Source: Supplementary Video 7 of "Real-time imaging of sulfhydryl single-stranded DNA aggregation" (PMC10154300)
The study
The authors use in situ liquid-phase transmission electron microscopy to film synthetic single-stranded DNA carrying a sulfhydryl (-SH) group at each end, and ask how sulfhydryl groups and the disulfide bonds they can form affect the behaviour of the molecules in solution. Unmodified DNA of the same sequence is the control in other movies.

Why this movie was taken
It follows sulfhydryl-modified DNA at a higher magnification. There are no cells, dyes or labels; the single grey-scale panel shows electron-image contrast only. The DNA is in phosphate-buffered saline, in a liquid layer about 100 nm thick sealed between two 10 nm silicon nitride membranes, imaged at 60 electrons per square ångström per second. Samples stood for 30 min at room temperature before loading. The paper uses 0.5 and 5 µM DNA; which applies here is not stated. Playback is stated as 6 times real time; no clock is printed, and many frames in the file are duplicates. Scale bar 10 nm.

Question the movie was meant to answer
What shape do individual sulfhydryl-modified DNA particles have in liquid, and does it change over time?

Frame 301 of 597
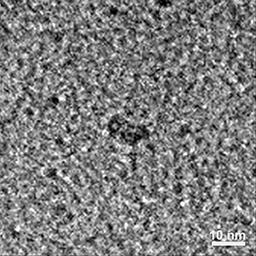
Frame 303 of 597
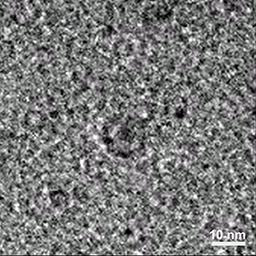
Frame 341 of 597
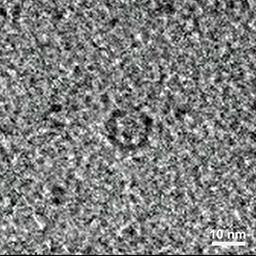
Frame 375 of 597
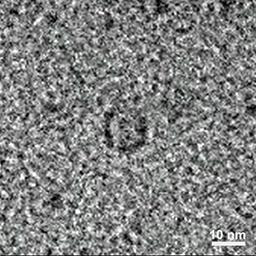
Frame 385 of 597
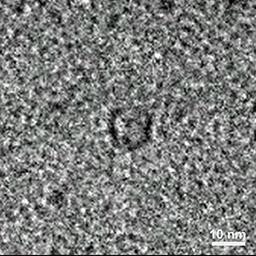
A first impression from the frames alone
The dense core vanishes while the surrounding rim survives and becomes more even. Frames: a rim of 12-13 nm around a dense core turns into a ring with a pale interior. The side away from the lower neighbour, weak before, fills in while the core loses contrast, and the outline does not grow. Inference: inner segments may move out to the rim, or a separate strand folded inside may leave. Flexible single-stranded DNA normally forms a filled coil, so a lasting hollow form needs closure, several linked strands, surface pinning or an optical cause. The grain, coarse just after 253, looks finer again by about 307, so a slow focus change could contribute.

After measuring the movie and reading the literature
A DNA particle loses its core, keeps its rim
In one electron-microscope movie, the one large DNA particle, about 13 nm wide, lost its dense centre over about 15 seconds while its rim kept its size; the small measured focus drift is too weak to explain this, and the cause, possibly beam damage, is untested.

What cannot be tested comes first. This is one particle, with no dose series, recorded focus series, raw frames or same-sized particle of unmodified DNA. The cause of the change is therefore inferred.

What is seen is clear. At frame 303 the particle has a dark centre inside a dark rim. Over about 15 s of real time the centre fades from -51 to -16 grey levels, and to about -8 after frame 381. The rim goes from -44 to -51, and its weak upper-right side fills in from -27 to -47 before weakening again. The diameter stays at 13.3-13.8 nm. The first reader's description holds, except that a faint core remains at 375.

The main worry is optics. Thon rings show a focus drift of about 5% in the window. It runs in the same direction as the core loss, which counts against my reading, but simulated ring-and-core images barely change over twice that range. The simulated gap between core and rim is brighter than the real one, so the model is imperfect. Thon rings cannot show focus sign, and an overfocused sphere can look like rim plus core. Neighbours stay dark after 253, though some later values overlap controls, and overfocus fits worsen from R2 0.92-0.94 (257-290) to 0.65-0.85 later. I put a real density change at 80% for this one particle.

Where the material went is open. Raw darkness inside the outline is flat, which suits movement into the rim, but the rim gains mostly before the core fades. In focus-corrected fits the rim takes up between about an eighth and about half of the core loss, depending on the assumed amplitude contrast.

Beam or radical breakdown is my first choice at 45%. The particle had taken about 3600-4500 electrons per square angstrom at the stated rate, and it later opens and shrinks. DNA damage in silicon nitride cells is documented. Against this, the paper cites a safe dose-rate threshold, and no strongly hollow particle was detected in Videos 3-6. That count is weak because the detector favours filled blobs.

The source prints the same disc, ring and arc in Fig. 5c and speaks of rolling and twisting. It does not separate core from rim or check focus, so what is new is a measured sequence and a focus control, n of 1. The file also has grain discontinuities that may be cuts, one misplaced frame, and a scale bar that by my estimate disagrees with the figure.

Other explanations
1. Optics, about 12%. The measured drift is too small by simulation, though only two defoci were simulated for ring+core. A sign flip near 253 is the serious form: Thon rings cannot see sign, and simulated overfocused spheres give dark core, paler middle, dark rim. Against it: the neighbours' 3-6 px annulus stays dark after 253 (-32 to -56 in all three, controls -9 to -23), where small weak-amplitude objects should have bright centres. Limits: that search picks dark spots; central values of the right neighbour after 380 (-63) and the lower-left after 430 (-57) overlap controls (-47 to -63); objects with stronger amplitude contrast can stay dark. Overfocus fits (amplitude contrast 0.1) reach R2 0.92-0.94 in 257-290, so they are not excluded there, and 0.65-0.85 in 291-418.
2. Inner segments move into the rim, about 20%. For: raw darkness within 22 px is flat over 303-375 (r=0.11) and the upper-right rim gains. Against: most of the rim gain comes before most of the core loss (rim -52.8 at 329-341, core still -38). The density fit does not settle it: at amplitude contrast 0.07 core mass falls 57k and rim mass rises 7k; at 0.15 (computed from the printed densities) core falls about 37k and rim rises about 17k, so up to about half could have moved.
3. A separate inner strand leaves, about 8%. Interior signal stretches upward at 361-394; nothing was tracked leaving.
4. Tumbling of a ring or bowl, the authors' rotational-diffusion reading in peer review, about 7%. Constant outline and a gradually fading centre fit poorly; a bowl was not simulated.
5. Splice, compression or averaging, about 8%. Faults are real, but the core declines within segments.

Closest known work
Nearest: PMC10154300 (source, opened): the same disc, ring and arc series in Fig. 5c. What is left as new is only the separate core and rim measurement and the focus check, on one particle.
PMC11962711 (opened at keyword passages): review citing OH-mediated DNA degradation, worse in silicon nitride than graphene cells; DNA-gold superlattices, no hollowing.
Not opened, search abstracts only, so leads rather than tests: PMC11681318 (radiolytic damage to polymers in liquid TEM); PMC9418928 (Sn cores vanish in SiO2 shells by in situ TEM; inorganic); PMC12594852 (hollow protein-DNA co-condensates).

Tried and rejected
Focus drift as sole cause (rejected on size, although it co-trends). Focus-sign flip at 253 (disfavoured, not excluded for 257-290). Grain as a focus cue (rejected, encoding). Frame 301 as a real collapse (rejected, misplaced). Full core-to-rim transfer (not supported; partial transfer open). Repeats in Videos 2-6 (none found, weak detector). One script failed and was rerun. Not run, as the 40 calls are used: Video 1 control, bowl simulation, detector test on rings, joint test of neighbour contrast with size-matched controls.

